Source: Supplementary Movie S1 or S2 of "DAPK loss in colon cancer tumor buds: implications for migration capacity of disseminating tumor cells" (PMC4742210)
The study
The authors measure the protein DAPK (death-associated protein kinase) in regions of human colorectal tumours, then change its level in colon cancer cell lines and test migration, invasion and colony growth.

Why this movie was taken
It belongs to the wound healing assay comparing HCT116 human colon cancer cells with normal DAPK (HCTwtDAPK) and a stable lentiviral DAPK shRNA knockdown line (HCTshDAPK). There is one movie per line; which line this file shows is unsure. Cells were grown to a confluent layer in culture inserts, treated with mitomycin C to block proliferation, and the insert was lifted to leave a cell-free gap of about 500 µm. Single panel, phase contrast, no fluorescent marker, 20x objective. The methods give one image every 10 min over 60 h; the file has 401 frames, so the exact span is unsure. No clock or scale bar is visible in the two frames checked.

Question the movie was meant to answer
Do the cells at the edges move into the gap, how fast, and singly or in groups?

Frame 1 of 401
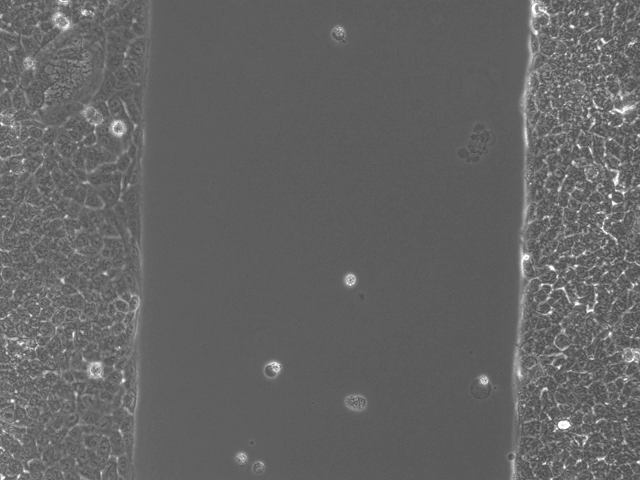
The system is two facing sheets of HCT116 colon cancer cells whose edges have just lost the insert wall that confined them. HCT116 cells are epithelial: cadherin junctions hold neighbours together, and integrins grip the substrate. In other epithelia, cells at a new free edge polarise, push out Rac- and Arp2/3-driven lamellipodia and pull followers along through those junctions; if junctions weaken, cells can leave singly. DAPK is a kinase linked to cell death, and it also acts on myosin and adhesion, so its loss could plausibly change speed or cohesion. Mitomycin C blocks proliferation, so closure should mainly reflect migration and spreading.

At this moment the sheets are still at rest. Both margins are nearly straight, keeping the shape of the insert, and no clear lamellipodia or escaping cells reach into the gap. The sheets differ: one is tightly packed, with phase-bright borders that suggest taller, crowded cells, while the other has flatter cells near its edge and one very large, granular, probably vacuolated or multinucleate cell. The few round or blebbed bodies in the gap are probably loose or dying cells and remnants left at insert removal, not migrants. Nothing here reveals which line this is.

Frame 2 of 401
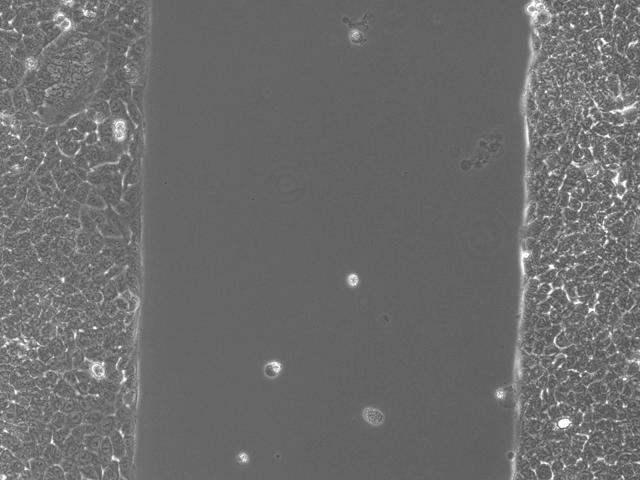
Both sheets are still in the lag before migration: after probably about 10 minutes, neither margin has measurably advanced, and no broad lamellipodium or escaping cell is visible. This fits the time edge cells need to polarise their actin and build new adhesions, and says nothing yet about DAPK.

The bodies in the gap support the earlier reading that they are not migrants. Several, including a small bright body with a pale bleb that now touches the crowded sheet, shift roughly 20-30 µm the same way without protrusions, which suggests passive drift; others barely move, so they are probably stuck to the substrate. The pale clump of vesicles near the crowded sheet turns slightly but stays clear of the margin.

In the flatter sheet, a rounded cell near the giant cell becomes a bright doublet. This could be cytokinesis, since mitomycin C may not stop a cell that has already replicated its DNA, but a dying cell splitting into blebs or two overlapping round cells could look the same. Nearby cell borders brighten, perhaps from local contraction or rounding, though a small focus change is possible.

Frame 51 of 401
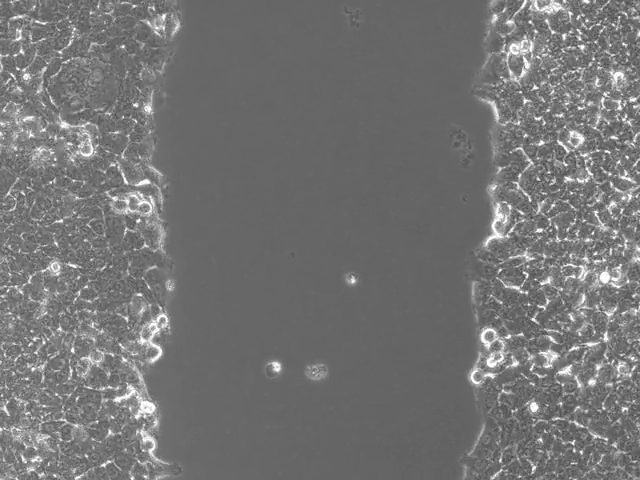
Both sheets have left the lag and are advancing as cohesive fronts. Taking the starting gap as 500 µm, it narrows by about 80-90 µm in roughly 7-8 h. The crowded sheet starts first, its margin scalloped within about the first hour or so, and gains about 50 µm; the flatter sheet stays straighter for longer and gains about 30 µm.

Cells behind the crowded edge become broader and flatter, so part of this advance is probably spreading as crowding is relieved, besides active crawling. Thin, low-contrast lamellae now project at several points, while bright, tucked-in stretches between them may be thicker or under actomyosin tension. Edge cells keep contact with their neighbours, and none clearly crosses the gap alone.

Rounded cells collect at both margins without leading. They could be dividing, dying or poorly attached; in the flatter sheet one becomes a pair, keeping residual division possible. The bodies left in the gap still behave as passive debris.

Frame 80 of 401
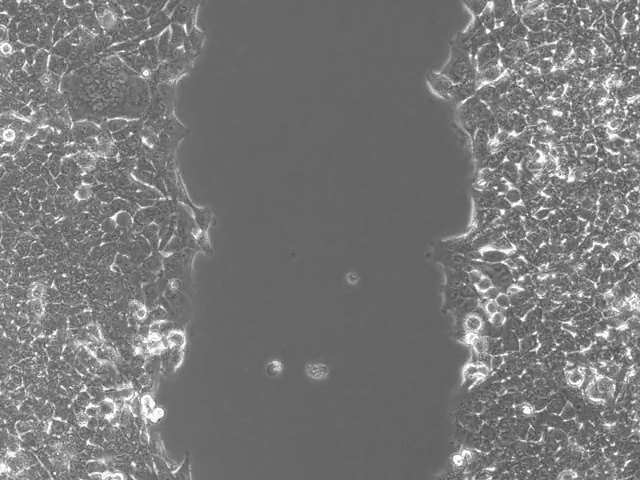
Both sheets are now advancing at about the same rate. Each gains roughly 30-35 µm in probably 4-5 h, leaving a gap of about 350 µm, so the flatter sheet has stopped lagging. Its giant cell becomes more angular and shifts about 25 µm toward the gap, suggesting that movement and tension reach cells several rows back, as intact junctions would allow.

The fronts become less even as small groups lead. In the crowded sheet, two protrusions built by broad, thin cells push ahead, with bright concave arcs beside them that may be under actomyosin tension; elongated cells form a similar point opposite. These resemble the leader-cell fingers of other epithelia, but no cell breaks away.

Rounded cells cluster where the flatter sheet barely advances, perhaps because they grip poorly. In the crowded sheet, thin lamellae overtake similar cells, and more cells round up behind them late in the interval; some lie in pairs, but division and death remain indistinguishable. The advancing margin also reaches the pale vesicular clump left in the gap, which is no longer distinct, so the sheet simply spreads up to or over it.

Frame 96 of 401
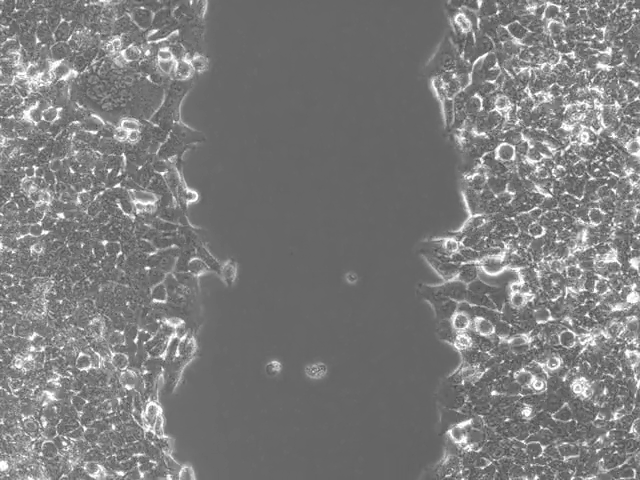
Both sheets keep closing the gap cohesively, but unevenly. Each front gains roughly 10-20 µm in probably about 2.5 h, leaving about 320 µm. In the flatter sheet, elongated edge cells slide obliquely along the margin and then turn outward, forming a narrow finger. Its tip cell now has a splayed, bright head on a thin stalk; it pulls ahead but stays attached. In the crowded sheet, one leading group stalls as a cell at its tip rounds up, while the other splits into two points around a bright concave edge, probably under actomyosin tension.

Many more cells round up behind both fronts, several as pairs or clusters around the giant cell. A cluster behind the crowded front flattens within about half an hour, which favours living cells, perhaps respreading after residual division, over death. Another rounded cell at that margin stays round and turns granular, so some may be dying. The giant cell is pulled another 15 µm or so toward the gap.

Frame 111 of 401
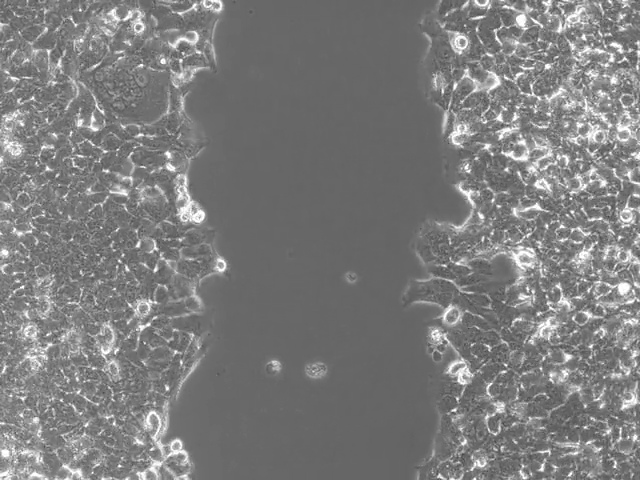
Both sheets keep creeping inward as cohesive groups, but leadership changes hands. Each front gains roughly 10-15 µm in probably 2.5 h, leaving a gap of about 300 µm. In the flatter sheet, the tip cell rounds up within about half an hour and falls slightly back, presumably after losing grip, while neighbours spread behind it and turn the thin finger into a blunt, broader wedge.

In the crowded sheet, the rounded cell at the stalled tip flattens, and that group resumes as a broad lamella. A second rounded cell flattens along the neighbouring point, which then extends about 20 µm. Rounding is therefore reversible in some cells, whether or not they divide. The concave edge beside these groups does not advance. Behind them a smooth patch about 35 µm wide opens, either a small tear under tension or a very thin cell.

The granular cell at this margin now carries rounded blebs, which strengthens the case for death. The giant cell shifts another 10-15 µm toward the gap.

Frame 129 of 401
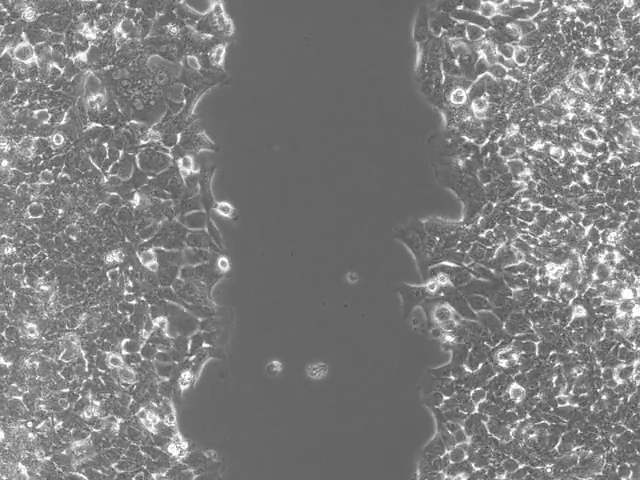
Both sheets advance cohesively, and rounding cells are carried with them. Over probably about 3 h the flatter sheet gains roughly 15-20 µm and the crowded sheet about 10 µm, leaving a gap near 270 µm. In the flatter sheet, the rounded tip cell barely moves while its neighbours draw level. Another rounded cell is carried forward about 35 µm as thin, elongated cells extend behind it. A long cell lying along the margin shortens into a compact, bright body while a lamella spreads beside it, perhaps after one end detached. The giant cell shifts another 25 µm or so.

In the crowded sheet, the smooth patch fills within about 1.5 h as cells spread across it, so any tear was transient. The upper group pushes a lamella about 25 µm ahead. The neighbouring point's front cell rounds, then appears as a bright pair: late division or blebbing remain possible. Thin lamella now surrounds rounded cells near the blebbed one, whose fragments partly disperse, fitting death.

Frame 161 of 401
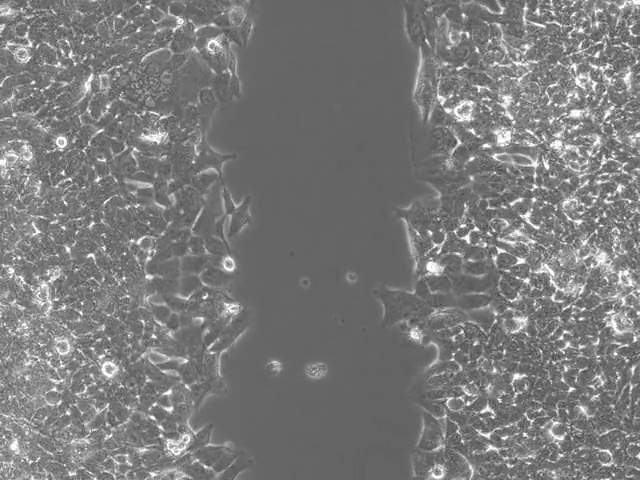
Both sheets keep closing the gap as connected fronts, with stalled stretches now catching up. Over probably about 5 h the flatter sheet gains roughly 25 µm and the crowded sheet about 20 µm, leaving about 225 µm. In the crowded sheet, the bright concave edge holds for most of the interval, then a thin lamella spreads across much of it within the last hour, perhaps as protrusion overcomes edge tension. The lower point pulls about 30 µm ahead behind a broad, splayed cell, with wide, flattened cells following it.

In the flatter sheet, one compact edge cell respreads late into a thin, angular cell. Only slender processes seem to connect it to the margin, so contact there may be loosening, but it has not left. Its neighbour stays round throughout.

The crowded sheet's bright pair disappears early, probably by flattening, which favours division over death. Farther back, a round cell becomes three-lobed, then heart-shaped: abnormal or failed division after mitomycin C, or blebbing, could explain this.

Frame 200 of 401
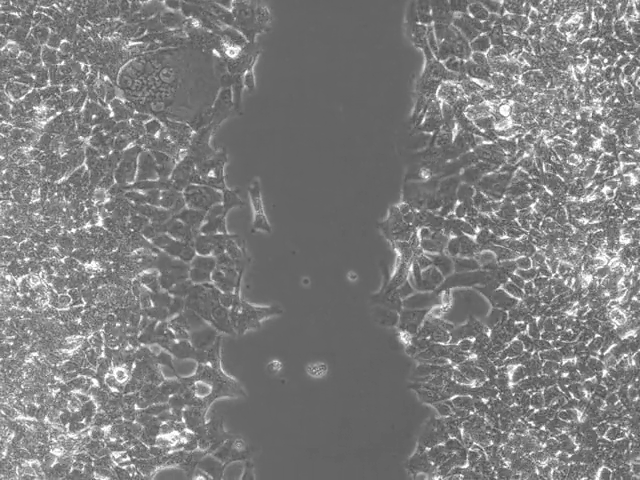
Both sheets still close the gap mainly as connected fronts, but the first cell now appears to break away. The angular cell at the flatter sheet's margin is pulled taut between two slender processes, with a clear bay behind it; about an hour before the end of the interval both let go within about 10 minutes, and it shortens into a spindle with broad ends. Such a sudden release fits contacts failing under tension rather than a gradual crawl outward, though a very thin tether could be invisible. Its rounded neighbour had already flattened, so it was alive.

Over probably about 6 h, the flatter sheet gains roughly 15-20 µm and the crowded sheet about 10 µm, leaving about 200 µm. In the flatter sheet, two pointed groups advance beside concave edges probably under tension. The giant cell's granular region barely moves while its clear region spreads gapward, suggesting spreading rather than whole-cell transport.

In the crowded sheet, the lower leader stalls while neighbours catch up. Behind it, a smooth patch about 50-60 µm wide opens within the last half hour beside a cell that rounds up and then crumples, perhaps a tear left by its retraction, or a very thin cell.

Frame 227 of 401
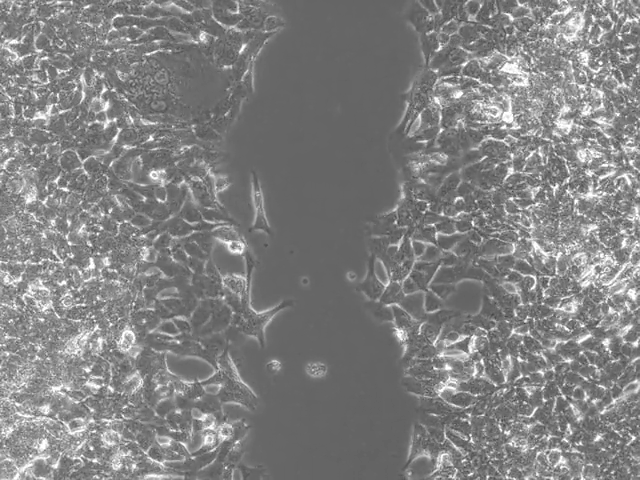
Both fronts creep inward, but pulling by leader cells now seems to strain the sheets from within. Over probably 4-4.5 h each gains only about 10 µm on average. The gap narrows to roughly 185-190 µm, and to about 100 µm where two leading groups face each other.

In the crowded sheet, the smooth patch widens to about 80 µm in the first hour as the crumpled body disappears, then shrinks to about 50 µm, mainly from the gapward side, as broad, flat cells spread around it. This favours a tear being resealed by crawling over a thin cell, though a fluid blister is possible.

The flatter sheet does the reverse: a small opening behind its lower leader stretches to about 70 µm, and another appears behind the upper leader, which is now forked with a taut, straight edge. Tension probably exceeds local junction strength.

The detached spindle cell elongates and tapers but barely travels, while the sheet edge nearly reaches its foot. Escape has therefore not become independent migration.

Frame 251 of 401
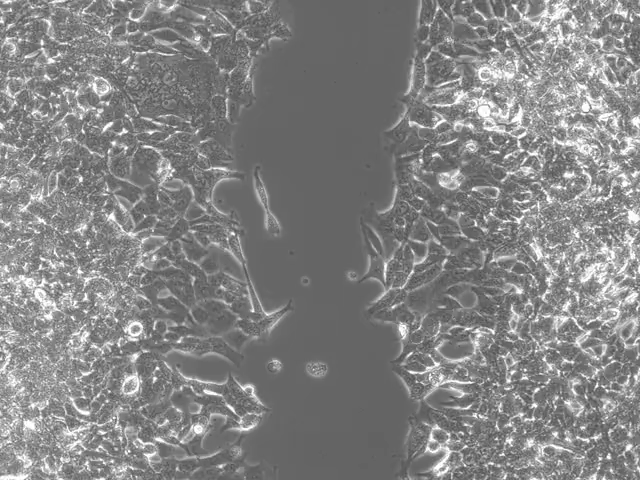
Both sheets are now spending much of their activity rearranging behind the fronts, so closure stays slow: the gap narrows by only about 10 µm in probably 3.5-4 h, to roughly 175-180 µm. In the flatter sheet, the opening behind the lower leader lengthens and now seems to join the gap, as if its gapward junction gave way under pull. The upper leader loses its lower arm and stalls. The bright, rounded cell behind it stretches along the taut edge, which thins into a cord that still tethers the leader.

In the crowded sheet, the smooth patch shrinks to about 25-30 µm, further supporting resealing, while another bright-rimmed opening widens nearby. A new point advances about 10 µm higher along this front. Behind it, one cell rounds and then shows a cleft, fitting residual division or blebbing.

The giant cell's granular contents move into its clear gapward region, so its body now probably follows the earlier spreading. The detached spindle cell swings its foot outward by about 10 µm but still does not migrate away.

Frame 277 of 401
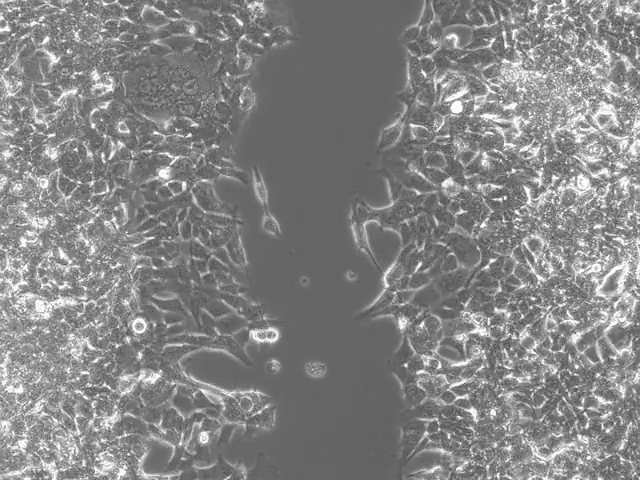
Leadership passes from the flatter sheet to the crowded one, while overall closure stays slow: the gap narrows by only about 5-10 µm in probably 4 h, to roughly 170 µm, nearly all of it from the crowded side. In the flatter sheet, the upper leader pulls in its arms and becomes compact over the first 1-2 h. Its cord holds until late, then fades to a faint strand within about 10 minutes, just as the leader turns into a bright, even doublet. The leader's rounding probably released the grip that kept the cord taut. The doublet fits residual cytokinesis, though blebbing or two rounded cells remain possible. The opening below stays unsealed, and another appears farther down this sheet.

In the crowded sheet, a slender cell at the front swings gapward and spreads into an anchor shape. A broad stalk and a thin trailing arm tether it around a clear space, while the point below extends about 10-15 µm. The old smooth patch disappears by mid-interval, supporting resealing, but a similar one grows nearby, so some patches may be thin cells.

The detached spindle cell still has not migrated away.

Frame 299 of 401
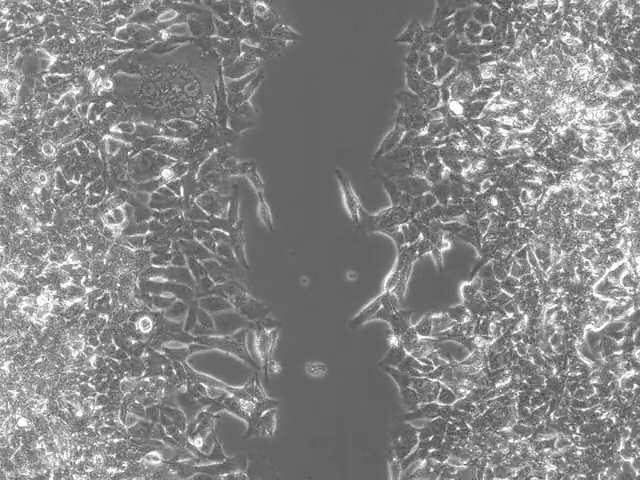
The crowded sheet now tears behind its own front, while the flatter sheet mends, so closure stays slow: the gap narrows by about 10-15 µm in probably 3.5 h, to roughly 155-160 µm. In the crowded sheet, cells in a thin, flat area round up, a sharp-edged opening appears beside them, and it then takes in the neighbouring smooth patch, reaching about 85-90 µm across. Its even, cell-free interior suggests that the patch was a very thin cell that lost grip, with tension pulling the rim back. One rounded cell later spreads against that rim, so it is alive. The anchor-shaped cell's trailing arm lets go about midway; the cell shortens and points gapward but stays joined to its stalk.

In the flatter sheet, the bright doublet becomes unequal, with one larger indented body and one small round lobe, then spreads into slender cells. It was therefore alive, but the uneven lobes make an abnormal division after mitomycin C, or temporary blebbing, as plausible as a normal late one. Cells bridge the gapward mouth of the long opening, enclosing it again, and the opening farther down fills. A pointed process from the sheet meets the detached spindle cell's rear, so its escape was probably temporary.

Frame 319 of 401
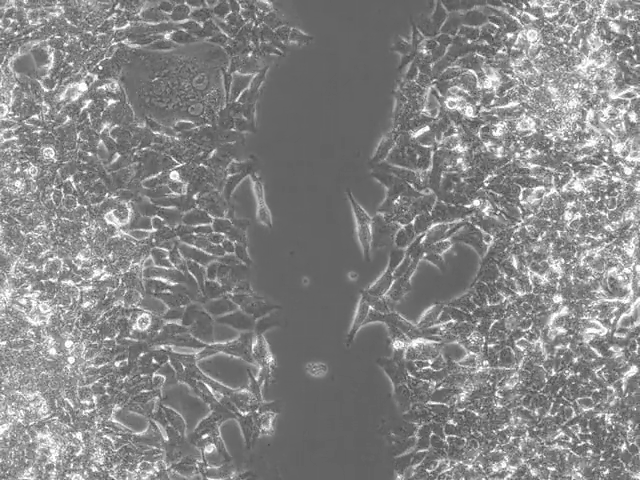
Both sheets now reshape their fronts more than they advance: in probably 3-3.5 h the gap narrows by only about 5-8 µm, to roughly 150 µm. In the crowded sheet, the anchor-shaped cell's stalk draws back over the second half of the interval. The cell becomes a spindle beside the margin, loosely joined or released, while cells behind it spread into the neighbouring concave bay. The leader below swings from pointing across the gap to lying along the margin, so its pull probably turns too.

The tear behind them enlarges a little in the first hour, then stops growing and returns to about its starting area. The round cell on its rim flattens early, and late on, cells at the upper rim spread lamellae into it, suggesting that crawling has begun to reseal it. The strip of cells separating it from the gap also broadens.

In the flatter sheet, the long opening shrinks from about 80 to 55-60 µm, but smooth patches appear farther down from mid-interval, either fresh tears or very thin cells. The spindle cell's rear stays in contact with its sheet, supporting temporary escape.

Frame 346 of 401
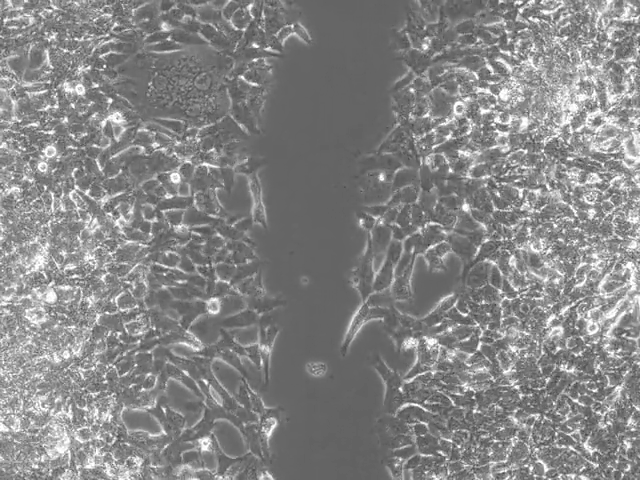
The crowded sheet reabsorbs its loose cell and reseals much of its tear, so repair now turns into forward progress. Over probably 4-4.5 h the gap narrows by about 10-15 µm, to roughly 135 µm, with both sheets contributing about equally. Midway, cells spreading out of the concave bay reach the spindle cell that had been the anchor-shaped cell, which then becomes part of the margin. Just above, a broad, thin front advances about 20 µm. The tear loses almost half its area as thin cells spread in from its upper and far rims, which supports crawling as the main closing mechanism. The leader below still points along the margin, pulling a curved arm around a clear bay.

The flatter sheet advances patchily, moving forward along some stretches while others stand still. Its spindle cell is drawn closer to the margin, and the long opening narrows further, but three neighbouring openings persist. The giant cell's granular contents move only about 5 µm, within the clear, thin rim that already surrounded them, so the cell has nearly stopped being carried forward although the sheet edge beside it still advances.

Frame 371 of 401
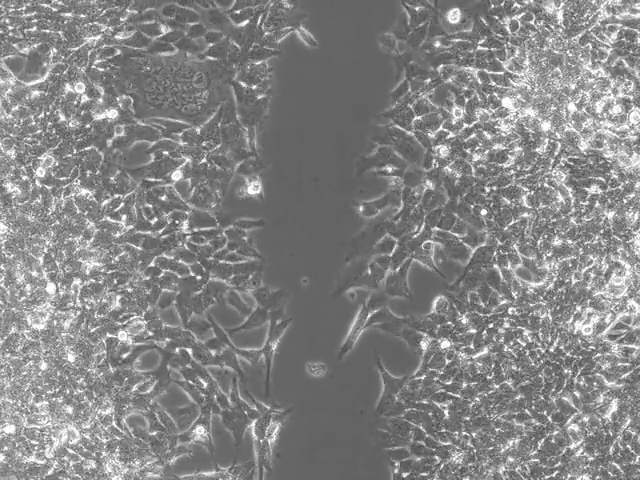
Both sheets advance only at a few points: in probably about 4 h the gap narrows by about 5-10 µm, to roughly 125-130 µm, and to about 60-65 µm at its narrowest. That narrowing comes mostly from the crowded sheet, where cells beside the diagonal leader spread a broad, thin lamella about 25 µm forward, mainly in the second half of the interval. The leader itself still lies along the margin.

The tear behind it now closes very little, losing less than a tenth of its area even though thin, pointed cells reach in from the upper rim, so resealing has slowed. A cell on the lower rim rounds up, and a smooth patch opens deeper in this sheet, so repair and loss of grip nearly balance.

In the flatter sheet, the spindle cell rounds abruptly midway, becomes two-lobed, then one bright, granular body at the margin. Death or failed division could explain this; independent migration never followed. Lower down, a compact edge cell stretches into slender forms, while openings persist. The giant cell's granular contents draw back by no more than about 5 µm.

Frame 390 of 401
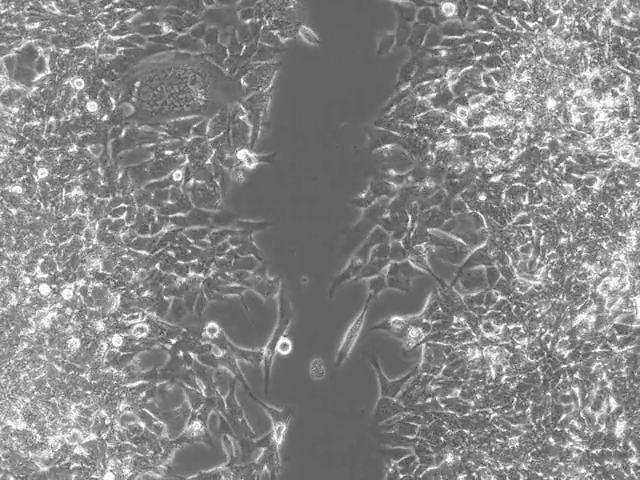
Junction failure now competes with the advance, although the fronts still creep: in about 3 h the average gap narrows by about 5-8 µm, to roughly 120 µm. In the crowded sheet, a cell in the arm behind the diagonal leader rounds midway and the arm parts, so the tear joins the gap. The broken end retracts toward the sheet, as expected if it was under tension, then re-extends a pointed process beside two rounded cells. The leader thins to a spindle but stays attached at its rear, so this side's resealing was undone by losing its rim.

The flatter sheet's long opening widens from about 50 to 90 µm as cells crossing it pull back and one rounds up. Higher up, the granular body is drawn back about 40 µm along the margin and a bay opens beside it, probably because neighbours lost grip. Lower down this margin, a round cell detaches and ends about 80 µm away after changing direction, without protrusions, then lodges against a slender edge cell. This suggests passive drift by a loosely attached mitotic or dying cell rather than single-cell migration.

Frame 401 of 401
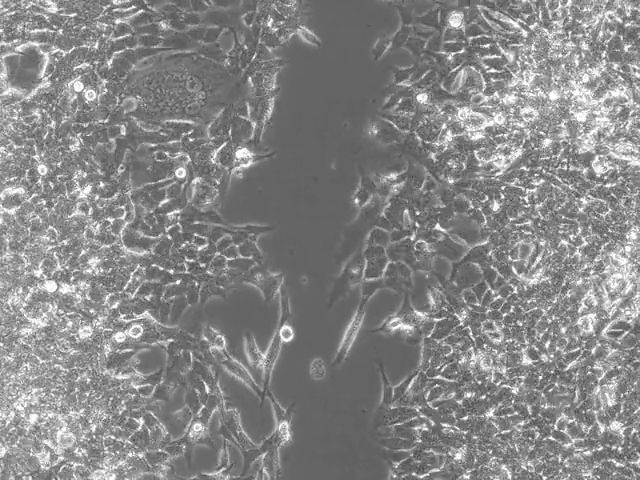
Both sheets end the movie cohesive and barely moving: over probably 1.5-2 h the average gap stays near 120 µm, as local spreading and loss of grip nearly cancel. In the flatter sheet, a rounded cell on the rim of the long opening flattens into a slender cell, so it was alive, and another spindle reaches into the opening, which stays unsealed. Clear space widens between the thin arms below.

In the crowded sheet, cells fill part of a shallow bay at one end of the front. Farther down, bright bodies appear as a smooth area expands beside the gap, either a very thin cell or a fresh tear. The broken arm does not reconnect, and its rounded cells merge into one irregular cluster. The diagonal leader remains attached.

Overall, closure was fast early, then slow and group-led; no cell clearly sustained solitary migration. Damage left by the mitomycin C treatment could explain the slowdown, as could relief of crowding, but this movie alone cannot assign it to DAPK.

